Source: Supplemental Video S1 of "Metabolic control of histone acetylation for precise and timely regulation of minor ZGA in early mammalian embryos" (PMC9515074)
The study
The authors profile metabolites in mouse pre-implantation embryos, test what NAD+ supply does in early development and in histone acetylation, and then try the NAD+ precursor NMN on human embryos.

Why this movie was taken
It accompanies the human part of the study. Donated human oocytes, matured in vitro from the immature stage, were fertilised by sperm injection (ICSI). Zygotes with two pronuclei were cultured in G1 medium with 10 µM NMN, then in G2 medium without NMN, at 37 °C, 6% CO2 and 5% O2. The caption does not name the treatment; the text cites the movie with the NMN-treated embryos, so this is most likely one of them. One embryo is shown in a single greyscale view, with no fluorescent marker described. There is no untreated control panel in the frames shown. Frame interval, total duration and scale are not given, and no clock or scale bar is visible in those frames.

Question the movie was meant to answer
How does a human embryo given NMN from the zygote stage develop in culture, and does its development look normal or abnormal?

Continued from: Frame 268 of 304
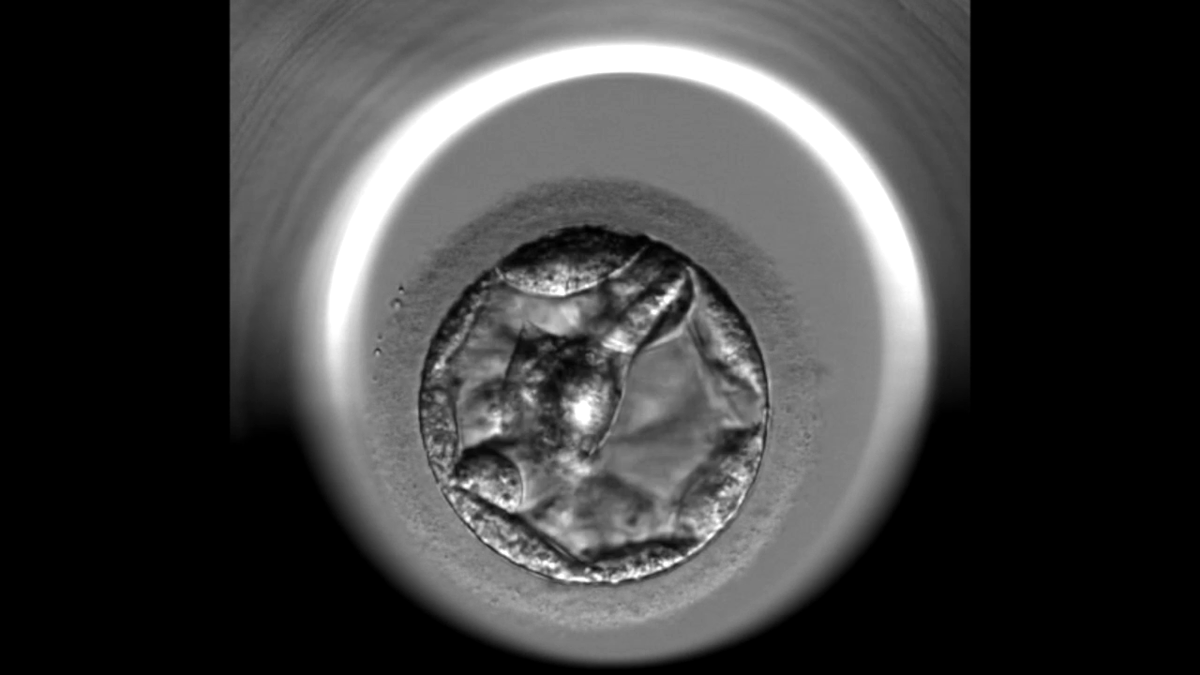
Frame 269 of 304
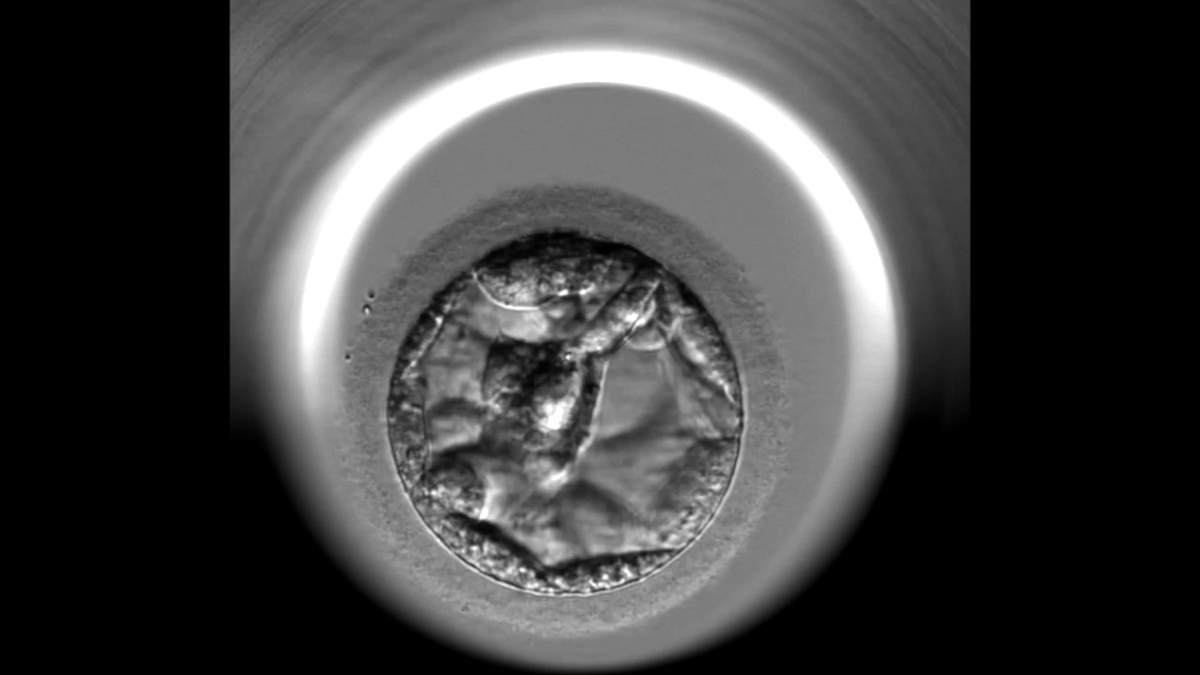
The embryo remains a blastocyst and shows no clear developmental step. Its blastocoel is still inflated: the cell mass, its tether to the rim and the flattened outer cells all persist, so the presumptive trophectoderm is still holding fluid without collapse. The embryo is only about two percent wider, too little to call a step in expansion.

The well, zona and embryo moved together without obvious rotation, so the dish was probably repositioned. This differs from the probable medium change, when the embryo took up a new orientation, but an unseen time gap is possible.

The rounded cell beside the rim has lost its smooth inner border and looks more angular, and small rounded outlines now show near the tether. The cell may be spreading into the trophectoderm, and the outlines could be small cells or blebs, but a changed focal plane could produce both. I would not count new divisions here.

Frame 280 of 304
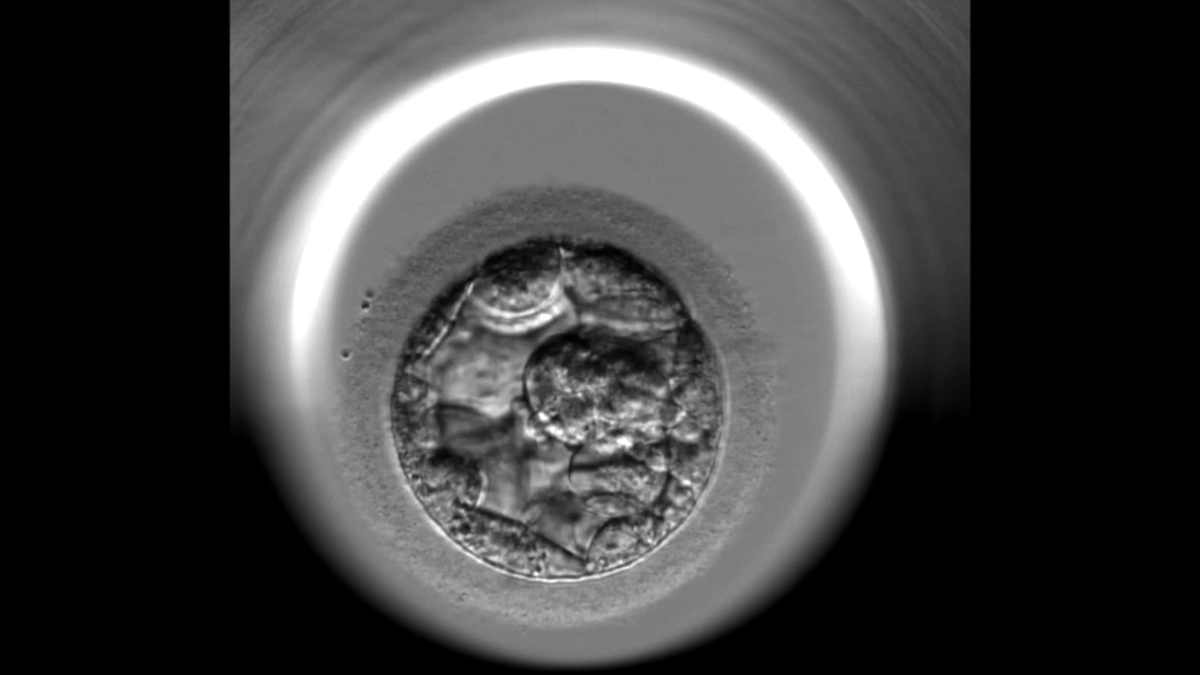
The blastocyst has collapsed and largely refilled, showing that its outer epithelium failed briefly but soon held fluid again. While the cavity was still full, a cell in the rim rounded up smoothly, probably entering mitosis. Within about two frames the large cavity emptied, and its thin wall buckled away from the zona into bulging cells, while the opposite side stayed in place and kept some fluid. Cell rounding during division and high cavity pressure are both proposed to break the seal between trophectoderm cells for a moment (PMC11247853). That could apply here, but the leak itself is not visible, and the rounded cell lay beside the stretch that buckled, not within it.

Refilling took several frames. The bulging cells flattened against the zona and clear spaces returned, presumably through renewed sodium pumping behind resealed junctions. The rounded cell gave way to two overlapping outlines only after the collapse, possibly daughters.

The embryo remains about 5% narrower. The thick tether is gone, and a broader, rounded mass sits against the collapsed side, probably inner cell mass plus unspread outer cells. Collapse is common, in about 37% of human blastocysts in pooled studies, but goes with lower euploidy and pregnancy rates (PMC10546075). Recovery therefore shows a working epithelium, not embryo quality or an NMN effect.

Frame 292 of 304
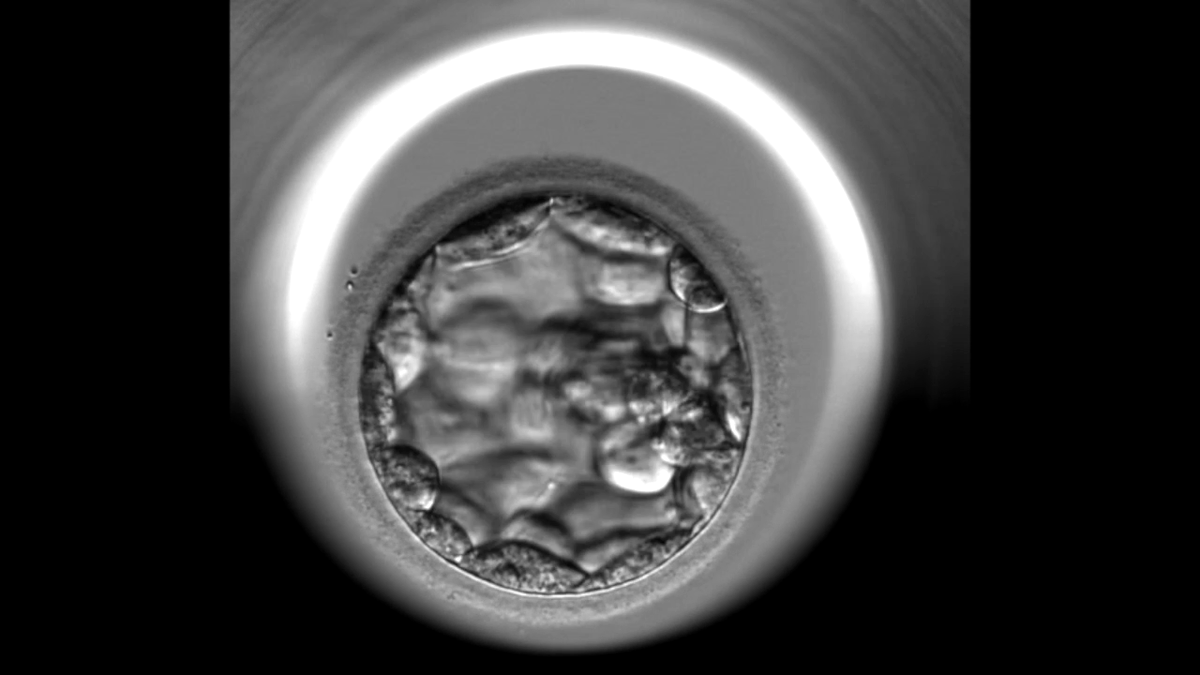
The blastocyst has moved from recovery into full expansion, growing steadily with no second collapse. It is now about 17% wider than at the last note and wider than before the leak. The zona has thinned clearly but is unbroken, so this is stretching rather than hatching. Fluid entry, probably still driven by trophectoderm sodium pumping, is outpacing any leakage through the resealed junctions.

The outer cells form a scalloped rim, bulging inward between thinner junctional regions as they stretch. Several round up along it, and one near the inner mass ends with a line across it. Some are probably dividing, though I see no definite furrow; one bulge flattens again within about two frames.

The large rounded mass loosens and settles as a smaller, lobed cluster against the wall, supporting the idea that it included outer cells thrown inward by the collapse. The remaining cluster is probably the inner cell mass, but it looks loose, with a smooth round cell at its edge, so its quality remains uncertain.

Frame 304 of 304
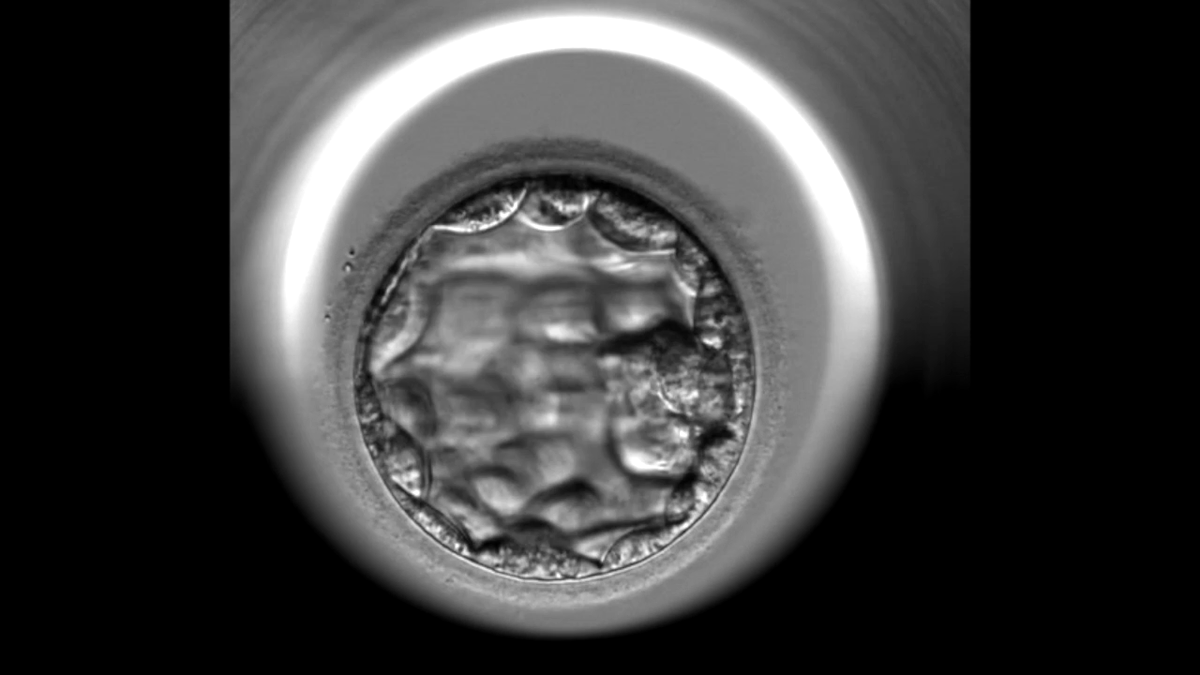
The blastocyst expands slightly further, partly deflates once more and then refills, so its outer epithelium still leaks but recovers well. As the embryo begins to narrow at frame 295, an outer cell on the upper wall bulges inward. By the next frame the embryo has lost roughly 14% of its width since its peak (perhaps a third of its volume), and that cell is fully rounded. Two rounded cells then sit in its place, probably daughters of a division. Mitotic rounding may have loosened a junction under pressure, but because rounding and narrowing come together, relaxing wall tension could equally have let the cell round.

This time the cavity never empties and the wall stays close to the zona. The zona recoils and thickens, then stretches again as the embryo refills to about the width it had just before the leak. The probable trophectoderm flattens into a well-populated rim, while the likely inner cell mass stays against the wall, still lobed.

The embryo ends as an expanded, unhatched blastocyst: broadly normal development despite fragmentation and uneven cleavage. Repeated collapse of full blastocysts has been linked to aneuploidy (PMC11247853), although this second event is shallow. The outcome shows compatibility with NMN, if treated, but not benefit, chromosomal normality or implantation potential.

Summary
A human zygote divides without growing, then its cells adhere, and the outer ones form an epithelium that traps fluid. Here the pronuclei break down by frame 14 and the zygote splits, unequally, at frame 22. Both blastomeres divide at frames 56–58, giving four cells. The third round runs from frame 98 to about 120, one cell at a time, and brings about eight cells. Fragments gather on one side. After a quiet phase and a probable medium change between frames 136 and 137, cleavage resumes at frame 170.

Compaction begins, loosens and resumes by frame 213, probably driven by cortical tension and E-cadherin adhesion. By frame 251 most cells have merged and pockets are opening; by frame 268 they have joined into a blastocoel, presumably filled by trophectoderm sodium pumping. The blastocyst collapses and largely refills between frames 271 and 280, expands by frame 294, and partly deflates and recovers by frame 304. It ends expanded and unhatched, with a probable inner cell mass against the wall. Real times are unknown, but the two-cell stage and the gap from three to five cells last about 34 and 43 frames, close to the 10:14 proportion reported for transferred human blastocysts (PMC4074839).

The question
The movie answers partly. If this embryo was NMN-treated, as the text suggests, it developed from zygote (frame 1) through cleavage (22–187), compaction (about 192–240) and cavitation (from about 243) to an expanded blastocyst (292–304). The sequence of stages and the relative pace of early cleavage look normal. Its quality is mixed: the first division was unequal, fragmentation was substantial, compaction was partial, the probable inner cell mass looks loose, and the blastocyst lost fluid twice. Collapse goes with lower euploidy and pregnancy rates in clinical studies (PMC10546075).

So NMN exposure at the zygote and cleavage stages would be compatible with blastocyst formation. One embryo without a control cannot show that NMN helped or caused the irregularities. NAD+, histone acetylation, chromosome number and implantation potential are not visible.

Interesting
1. An outer cell rounds up while the cavity is still full before the first fluid loss (frames 270–272), and another rounds as the second begins (295–296). Mitosis may loosen junctions under pressure, or falling wall tension may let cells round. Only the first event has the order that rounding as a cause requires, and two events prove nothing. Live imaging of chromatin and junctions with a fluid tracer, in mouse and donated human embryos, could test this.

2. Some cells stayed outside the compacting mass, and at least one bulging cell later joined the rim (frames 213–268). The embryo may set aside weak or aneuploid cells, or simply recruit late adherers. Recruitment is fairly clear; selection is speculative. Lineage tracing with single-cell genome sequencing of excluded and included cells would distinguish these.

3. The unequal first division was followed by an order of divisions that tracks ancestry: the larger blastomere divided first (frames 55–58), and both its daughters divided before those of the smaller one (98–120). Divisions in the smaller cell's line also blebbed most. Cell volume, inherited cytoplasm or a chromosome error could each explain this, and it may be chance in one embryo. Measuring volumes and division times in many embryos, then sequencing the two lineages, could separate them.

